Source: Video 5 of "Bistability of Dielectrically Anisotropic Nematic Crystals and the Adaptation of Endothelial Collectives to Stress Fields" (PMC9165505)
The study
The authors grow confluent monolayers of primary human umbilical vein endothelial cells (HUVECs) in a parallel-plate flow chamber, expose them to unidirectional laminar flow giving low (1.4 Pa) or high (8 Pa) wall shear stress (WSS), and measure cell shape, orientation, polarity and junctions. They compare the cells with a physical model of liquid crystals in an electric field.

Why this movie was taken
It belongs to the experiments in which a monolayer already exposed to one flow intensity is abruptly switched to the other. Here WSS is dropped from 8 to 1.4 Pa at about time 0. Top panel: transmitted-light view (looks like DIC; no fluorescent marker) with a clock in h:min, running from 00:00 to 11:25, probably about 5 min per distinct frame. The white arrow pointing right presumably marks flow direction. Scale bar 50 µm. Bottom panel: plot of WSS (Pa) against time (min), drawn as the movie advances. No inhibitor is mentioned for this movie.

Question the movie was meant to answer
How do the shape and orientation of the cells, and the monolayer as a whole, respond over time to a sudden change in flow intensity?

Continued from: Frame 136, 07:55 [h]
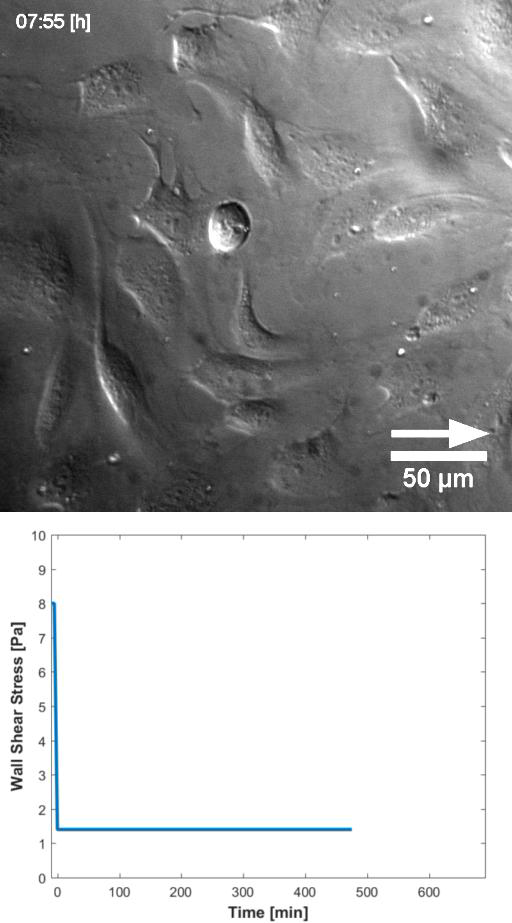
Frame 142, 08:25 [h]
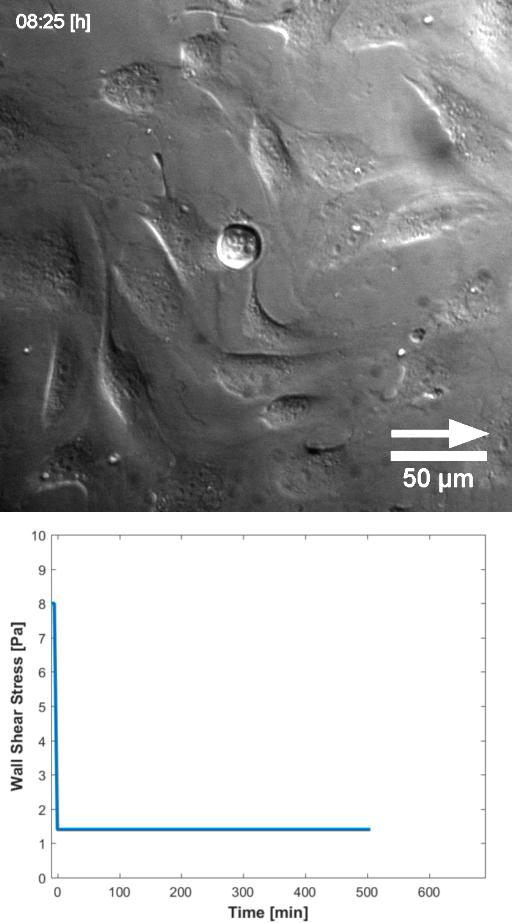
The monolayer's flow-wise pair is separating in behaviour: both cells release their rears, but neither lengthens. The upper one loses its thin tether by about 490 minutes and ends with a rounded rear, roughly 10 µm downstream. The lower one travels nearly 20 µm and stays compact. Their shared orientation now rests more on the borders, including the sharpening one above them, than on elongated bodies. The L-shaped neighbour advances about 8 µm with its upper taper still transverse, so its older adhesions have not fully let go.

Farther downstream, the formerly slender cell keeps its lens shape near the flow axis while advancing only about 5 µm, so its new axis is holding. Far upstream, a granular cell moves about 13 µm downstream and starts to tilt. With these changes the edges across the field no longer favour the transverse direction as they did early on. Upstream of the rounded cell, a ragged rear is pulled into a long, straight oblique edge, probably by contractile actin, leaving a retraction thread above.

The rounded cell has stayed round for about 95 minutes, drifting roughly 10 µm, mostly across the flow. Its vesicle-like granules and lack of a furrow further weaken the case for normal mitosis; arrest, detachment or death remain possible. Two upstream spindles are still transverse.

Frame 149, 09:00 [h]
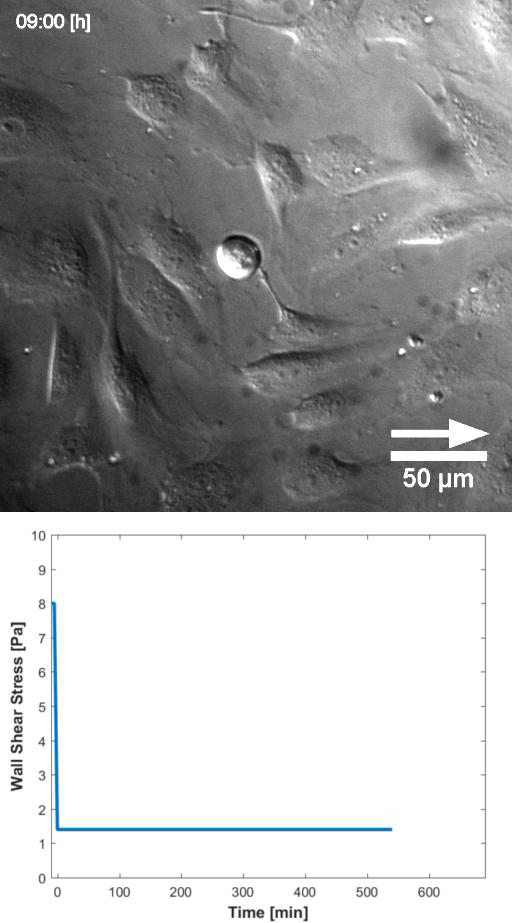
The monolayer's L-shaped cell is now giving up its transverse arm, completing the step I expected: protrusion turned first and older adhesions are letting go later. Its body moves roughly 15–20 µm downstream while the upper arm, still attached beside the rounded cell that was once its spindle partner, thins to a narrow tether by 535–540 minutes. The flow-wise pair below also advances about 15 µm. Its upper member now ends in a pointed rear, so three neighbours lie near the flow axis. Local alignment is therefore strengthening, probably through matched migration and shared junctions.

Upstream of the rounded cell, a neighbour reels in its beaded retraction thread by about 520 minutes, and the straight oblique edge beside it then softens. That edge was transient rather than a lasting contractile border. Farther upstream, the granular cell advances about 10 µm and becomes clearly oblique.

The rounded cell drifts about 5 µm across the flow, smooth and undivided, with only a small surface projection. Its roughly two-hour rounding makes arrest or detachment likelier than normal mitosis, without proving either. The spindle above it remains oblique with a lower tail, and the lower upstream spindles stay transverse.

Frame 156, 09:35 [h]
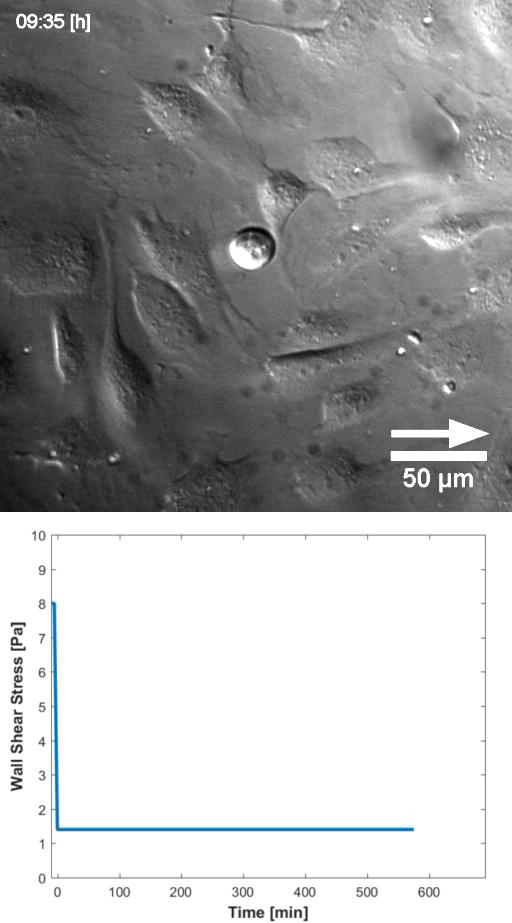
The monolayer's L-shaped cell completes its turn: its thinned transverse arm lets go beside the rounded cell by about 550 minutes and is reeled in as a small knob, absorbed by 575. This supports the sequence of protrusion turning first and old adhesions failing later, although the cell ends as a compact body near the flow axis rather than a long one. The cell below keeps a straight flow-wise border as its rear advances about 15 µm, so local alignment outlasts this release.

The spindle above the rounded cell shortens its lower tail and gains a downstream corner. From about 560 minutes a smooth arc runs below it, and a wavy border appears upstream of the vacated arm. Together these margins enclose an almost textureless zone around the rounded cell. Neighbours' thin lamellae may be re-laying contacts there, but bare substrate exposed by the released arm is just as possible.

The rounded cell drifts about 8 µm, undivided, with droplet-like contents, further favouring arrest or degeneration over normal mitosis. Upstream, one steep rear shortens by roughly 10 µm but stays transverse, so turning remains regional.

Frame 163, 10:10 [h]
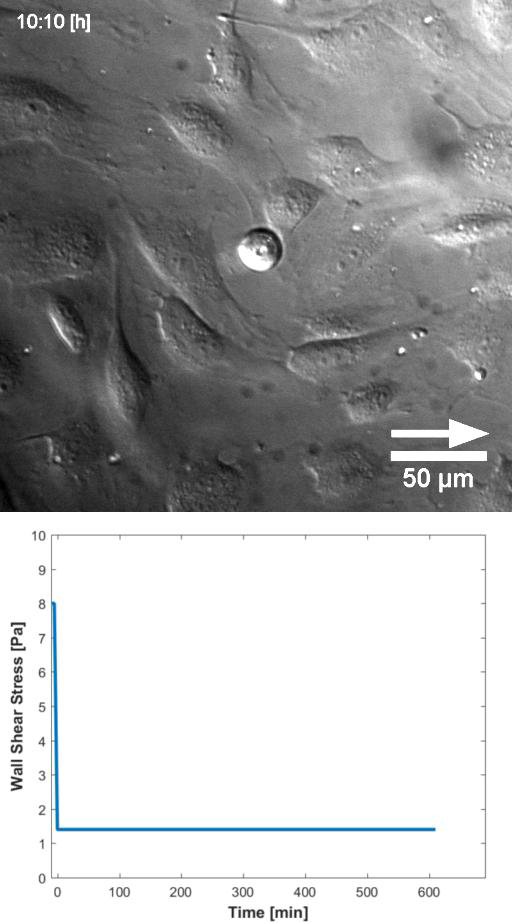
The monolayer's upstream cells are now tilting together, the broadest coordination so far. The steep-reared cell that only shortened earlier swings its sharp rear progressively from nearly transverse to clearly oblique. Two granular cells upstream of the rounded cell take a similar slant: the upper draws its rear into a long straight ridge, while the lower slides roughly 15 µm obliquely downstream behind a scalloped edge. Above them, a third granular cell, already oblique, moves about 15 µm downstream and 12 µm across the flow along that same slant. Similar junctional tension or matched migration probably couples their axes, as in a nematic domain. The neighbouring long spindle still keeps its steep taper, so the domain is incomplete.

Downstream, the flow-wise cell keeps its straight border as its rear advances about 8 µm. The former spindle above the rounded cell straightens its curved lower tail and becomes a compact wedge. Smooth ground still surrounds the rounded cell within curved neighbour margins.

The rounded cell drifts about 5 µm, undivided, its droplets giving way to one prominent central body, still favouring degeneration.

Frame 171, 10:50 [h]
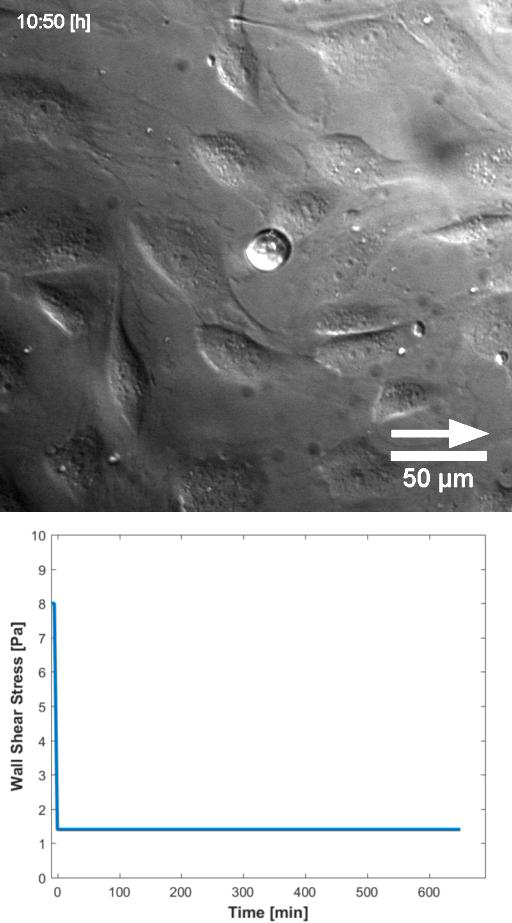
The monolayer's regional turn is progressing: the scalloped-rear cell upstream of the rounded cell now moves and rotates together. Its body travels about 20 µm downstream and slightly across the flow, while its straight upper ridge swings to a shallower angle and the rear stays broad. Probably front protrusion sets the new axis as rear adhesions release unevenly. The steep-reared cell farther upstream tilts further too, to roughly 45°, beneath a newly sharp flow-wise border. The long spindle beside it remains transverse, so the domain is still incomplete.

Downstream, the flow-wise cell's short transverse rear wall is pulled in by about 625 minutes, leaving an oblique rear roughly 15 µm ahead, while its straight border with the cell above persists. That is another rear release survived by the local axis. In contrast, a compact cell below gains a sharp transverse rear as it advances about 15 µm; migration alone does not align every edge.

The rounded cell drifts about 5 µm, undivided, its central body replaced by several bright granules, still favouring degeneration.

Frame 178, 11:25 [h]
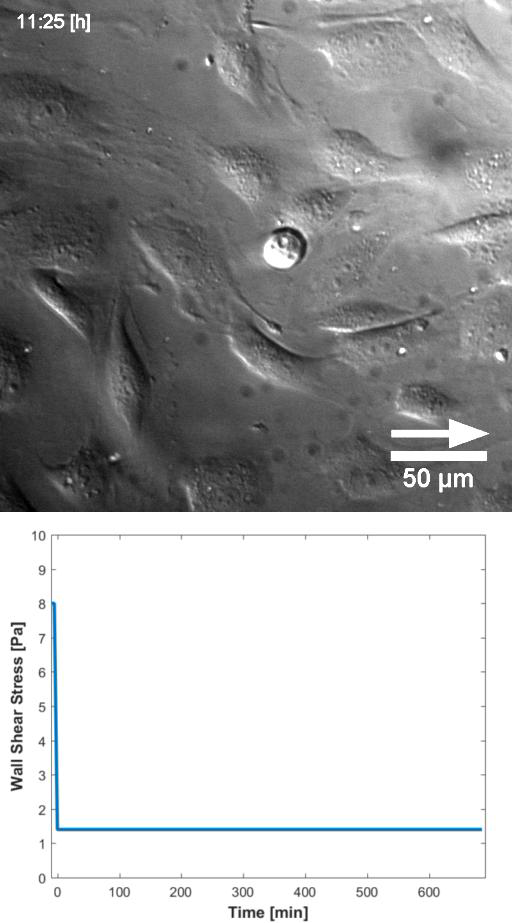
The monolayer ends the movie with its flow-wise and oblique groups extending, though not yet as one aligned sheet. The flow-wise pair's shared border lengthens by roughly 10 µm and stays straight as the upper cell tapers into a lens. Just upstream, a cell advances about 15–20 µm and its broad rear becomes a long oblique ridge by 680 minutes, probably through uneven adhesion release and actomyosin contraction. Above it, a lens-shaped fold opens along the curved border from about 655 minutes, then narrows and carries a small knob at one end by 685, perhaps a retracting neighbour's tail; a small junctional gap cannot be excluded.

The compact cell below loses its transverse rear by about 670 minutes, so the edge I contrasted with local alignment was transient. Farther upstream, the tilted cell keeps its oblique ridge, while the long spindle's upper taper shortens but stays transverse. The rounded cell drifts nearly 10 µm, vacuolated and undivided.

After more than 11 hours at 1.4 Pa, the net edge orientation has moved from across the flow toward it. The change was regional, made through shortening, migration and turning in groups rather than one synchronous rotation, and it has no clear plateau yet.

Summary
The endothelial monolayer stores its flow history in junctions, adhesions and stress fibres, probably explaining why its shape changes over hours although shear fell within minutes. At 00:00 many cells are spindles lying across the flow, and the sheet's net orientation stays nearly flat for about six hours. Cells nevertheless migrate, mostly downstream, releasing their rears and often shortening. Probably Rac-driven protrusion and RhoA-driven contraction cooperate here, although neither is labelled. One cell gains a near-flow axis around 03:50–04:30 but becomes compact by 05:10. The central spindle pair then splits in behaviour: one member shortens by 06:20, rounds by 06:50 and never divides in view, while its partner becomes the L-shaped cell whose turn toward the flow is complete by 09:35. From about 06:30 edges across the field lose their transverse bias. A flow-wise group forms from 07:25 and upstream cells tilt together from about 10:10. At 11:25 orientations are mixed: flow-wise, oblique and a remaining transverse spindle. Smooth, almost textureless areas open beside the central spindle from about 02:50 and around the rounded cell after 09:10; they may be bare gaps or very thin lamellae, which unlabelled optics cannot separate.

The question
This movie answers the question partly. After the drop, the monolayer loses transverse order only after a delay: edge orientation holds to about 06:00, then shifts from mainly transverse toward the flow until the end, without a clear plateau. Individual cells shorten or migrate earlier, then turn in local groups. Compare the transverse spindles at 00:00, the persistent central pair at 03:15, its shortening at 06:20, flow-wise borders at 08:25, and the longer shared border at 11:25. The direction fits other work in which HUVECs align with flow at roughly 1–2 Pa but lie misaligned or perpendicular outside that range (PMC4337723). The same paper's companion movies agree in part: cells under constant 8 Pa gain transverse order, and after a stepwise drop to 1.4 Pa transverse order is still strong more than five hours later and fades over the following day without clear flow alignment. No endpoint or time constant can be given from this single field, and cells drift into and out of it, so some change may reflect replacement.

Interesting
1. Two neighbouring spindles with the same flow history take opposite courses: one detaches both ends and rounds, while its partner extends along the flow before its transverse arm releases (07:55–09:35). Old adhesions may limit reorientation. Fairly sure of the sequence and identities, less of the cause. Test: image paxillin and actin live, with and without ROCK or FAK inhibition.

2. Most cells migrate downstream after the drop, typically about 5 µm/h and some more than 15, yet one carries its nucleus about 14 µm upstream around 04:30. A companion monolayer at constant 1.4 Pa shows little net drift, so the downstream movement may depend on flow history rather than on 1.4 Pa itself; a different field and preparation could also explain it. Active crawling or neighbour pulling could outweigh flow guidance. Sure of the movement, unsure of the mechanism. Test: track nuclei with traction-force imaging, with constant-flow and stopped-flow controls.

3. One former spindle rounds by 06:50 and remains undivided, drifting and vacuolated, for over four hours while neighbours pass. It could be an arrested mitosis, or a dying cell being cleared, and it ends inside smooth ground that may be a gap. Fairly sure it is not normal division; its fate, and any link to the shear drop, are unknown. Test: label histone H2B, caspase activity and VE-cadherin, and count such cells under constant versus reduced shear.

